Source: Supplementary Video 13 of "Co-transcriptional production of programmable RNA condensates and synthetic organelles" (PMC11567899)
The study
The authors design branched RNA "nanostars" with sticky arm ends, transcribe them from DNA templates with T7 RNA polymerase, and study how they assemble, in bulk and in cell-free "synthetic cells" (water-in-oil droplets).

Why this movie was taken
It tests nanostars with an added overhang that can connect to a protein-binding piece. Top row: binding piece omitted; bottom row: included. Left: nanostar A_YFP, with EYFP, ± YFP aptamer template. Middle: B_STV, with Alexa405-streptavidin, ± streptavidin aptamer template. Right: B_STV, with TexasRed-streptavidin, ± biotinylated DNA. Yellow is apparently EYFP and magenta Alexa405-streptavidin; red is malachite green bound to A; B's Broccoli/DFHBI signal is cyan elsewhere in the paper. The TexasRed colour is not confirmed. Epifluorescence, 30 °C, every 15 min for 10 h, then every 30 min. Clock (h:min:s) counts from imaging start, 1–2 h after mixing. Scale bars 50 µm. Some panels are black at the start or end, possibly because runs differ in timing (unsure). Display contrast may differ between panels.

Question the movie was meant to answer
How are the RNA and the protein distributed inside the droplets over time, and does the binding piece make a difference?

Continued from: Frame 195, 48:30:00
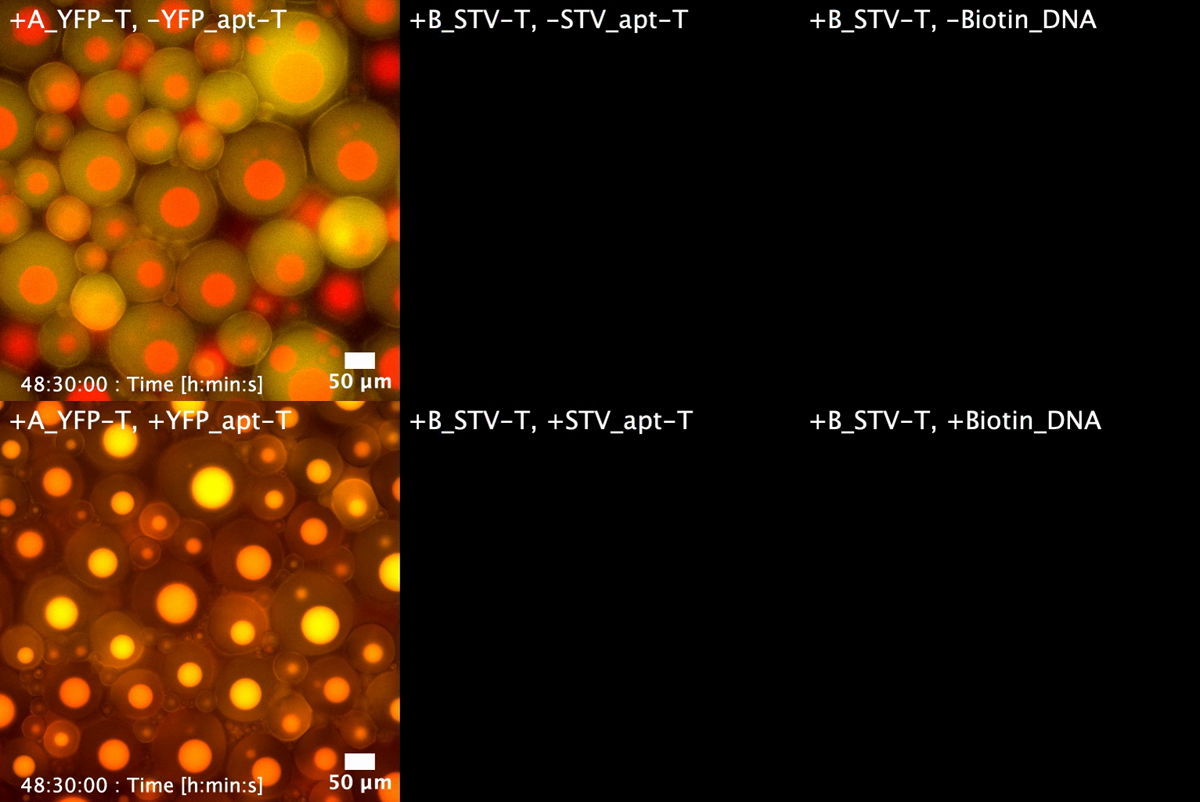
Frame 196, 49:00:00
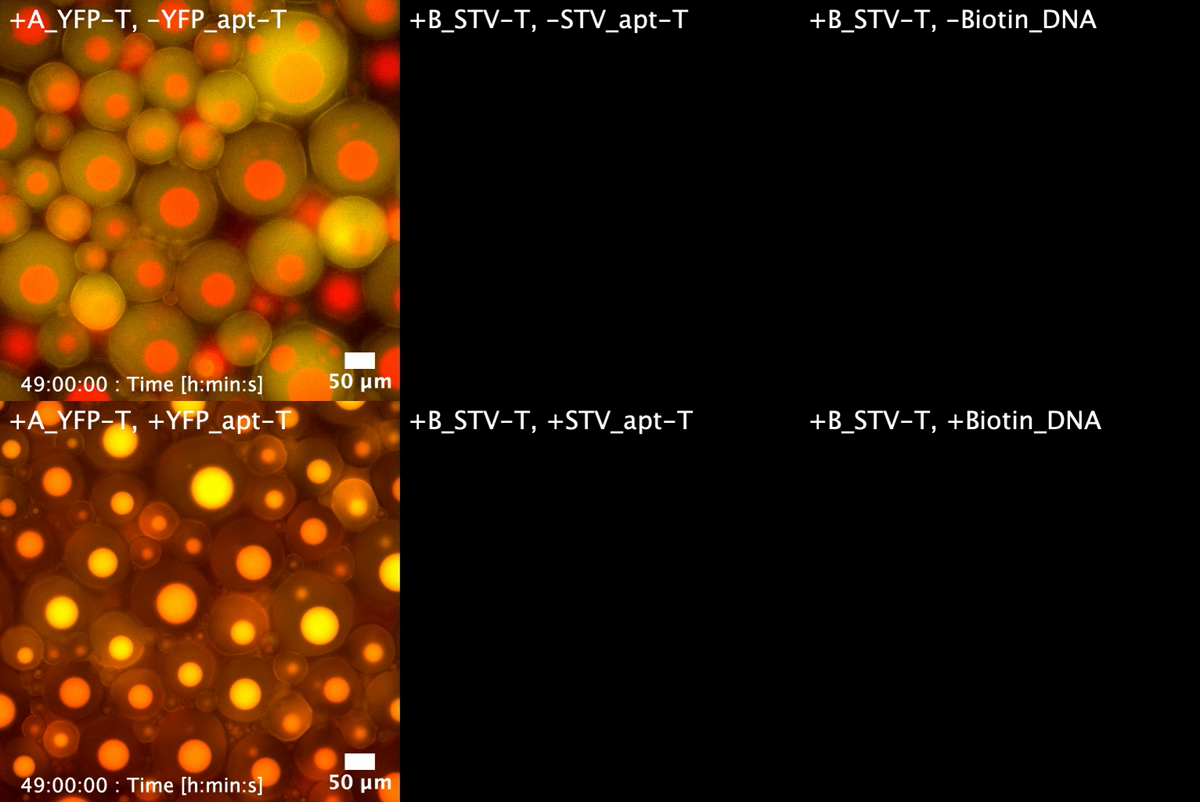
The A condensates do not visibly change over this half hour: with or without YFP aptamer, they keep their size, round shape and brightness, as expected near the end of relaxation. Linked EYFP stays with malachite green-stained RNA, while unlinked EYFP still fills the lumen.

With YFP aptamer, the balance of EYFP to malachite green differs between neighbouring condensates but holds steady within each. Each droplet probably keeps the mix of protein, templates and dye it was loaded with, and trades little through the oil, although droplet depth also affects brightness. In one droplet a small, blurred satellite persists beside a much larger A body without visibly shrinking. If both share that lumen, even fluid A seems to coarsen mainly by contact, with RNA exchange through solution too slow to matter here, much as suggested for B. Half an hour of stillness cannot rule out slow exchange.

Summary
T7 polymerase makes RNA nanostars inside each droplet, and their sticky arms should join them into condensates that take up protein only through a binding piece. At 00:00 EYFP and streptavidin fill the lumens. With aptamers, protein-bearing networks appear by about 00:30 (A) and 00:45 (B), then thicken into spiky bodies; unlinked B forms RNA networks just as early. The TexasRed samples first become visible at 03:30, already condensed. RNA signals rise steeply until about 09:45. Condensate size then levels off, presumably as transcription runs down, although malachite green keeps rising slowly.

Surface tension then dominates. A with YFP aptamer is mostly round by about 07:45, whereas B is still rough at 16:30 and rounds over one to two days. Beads merge over hours in both: in A with YFP aptamer between 09:45 and 16:30, and in B with biotinylated DNA and without streptavidin aptamer, so both behave as slow liquids. With biotinylated DNA, a protein-poor shell surrounds a speckled, streptavidin-rich core that evens only slowly. B recordings end by about 48:30; A is still essentially steady at 49:00.

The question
The movie answers this clearly for overall location and partly for binding. RNA condenses in every sample, usually into one main body per droplet. Without the binding piece, EYFP and streptavidin largely stay in the lumen; with it, they concentrate in the condensates and the lumen is comparatively dark. The frames at 16:30, 27:30 and 47:30 show this in all three pairs, against diffuse protein at 00:00 in the aptamer pairs. As displayed at 16:30, linked protein is about three to four times brighter in condensates than beside them, against about 0.9–1.1 times for unlinked protein.

Display contrast, out-of-focus light and the unconfirmed TexasRed colour prevent measuring how much protein is bound or wholly excluded. Unlinked Alexa405-streptavidin comes to dip over B's bodies, but TexasRed-streptavidin does not. With streptavidin aptamer, streptavidin looks weaker relative to Broccoli by 47:30. Unlinked streptavidin fades by a similar fraction and the linked lumen does not brighten, so bleaching is likelier than release.

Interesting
First, unlinked A is nearly round at 16:30 while unlinked B remains spiky. The difference is clear, but B's arms alone are unlikely to cause it: in the paper's Supplementary Video 6, A and B without overhangs both become round within about an hour or so of imaging, though their bodies are somewhat smaller. The overhangs, added proteins or transcription rates may therefore slow relaxation here. Making B_STV without streptavidin, and plain B with it, then measuring merger times would separate these.

Second, the streptavidin-rich core and protein-poor shell suggest that a fixed biotinylated-DNA supply is captured early, and later RNA joins outside. The pattern is clear; this explanation is probable. Adding linker late, varying its dose, or using monovalent streptavidin would separate supply from cross-linking.

Third, small bodies persist beside larger ones, as in one droplet without biotinylated DNA at 47:30 and one A droplet at 49:00, whose satellite keeps nearly the same EYFP signal from 29:00. Coarsening may need contact because RNA exchange through solution is slow. I am only moderately sure, because epifluorescence may superimpose separate droplets. Confocal stacks and photobleaching whole satellites would test this.

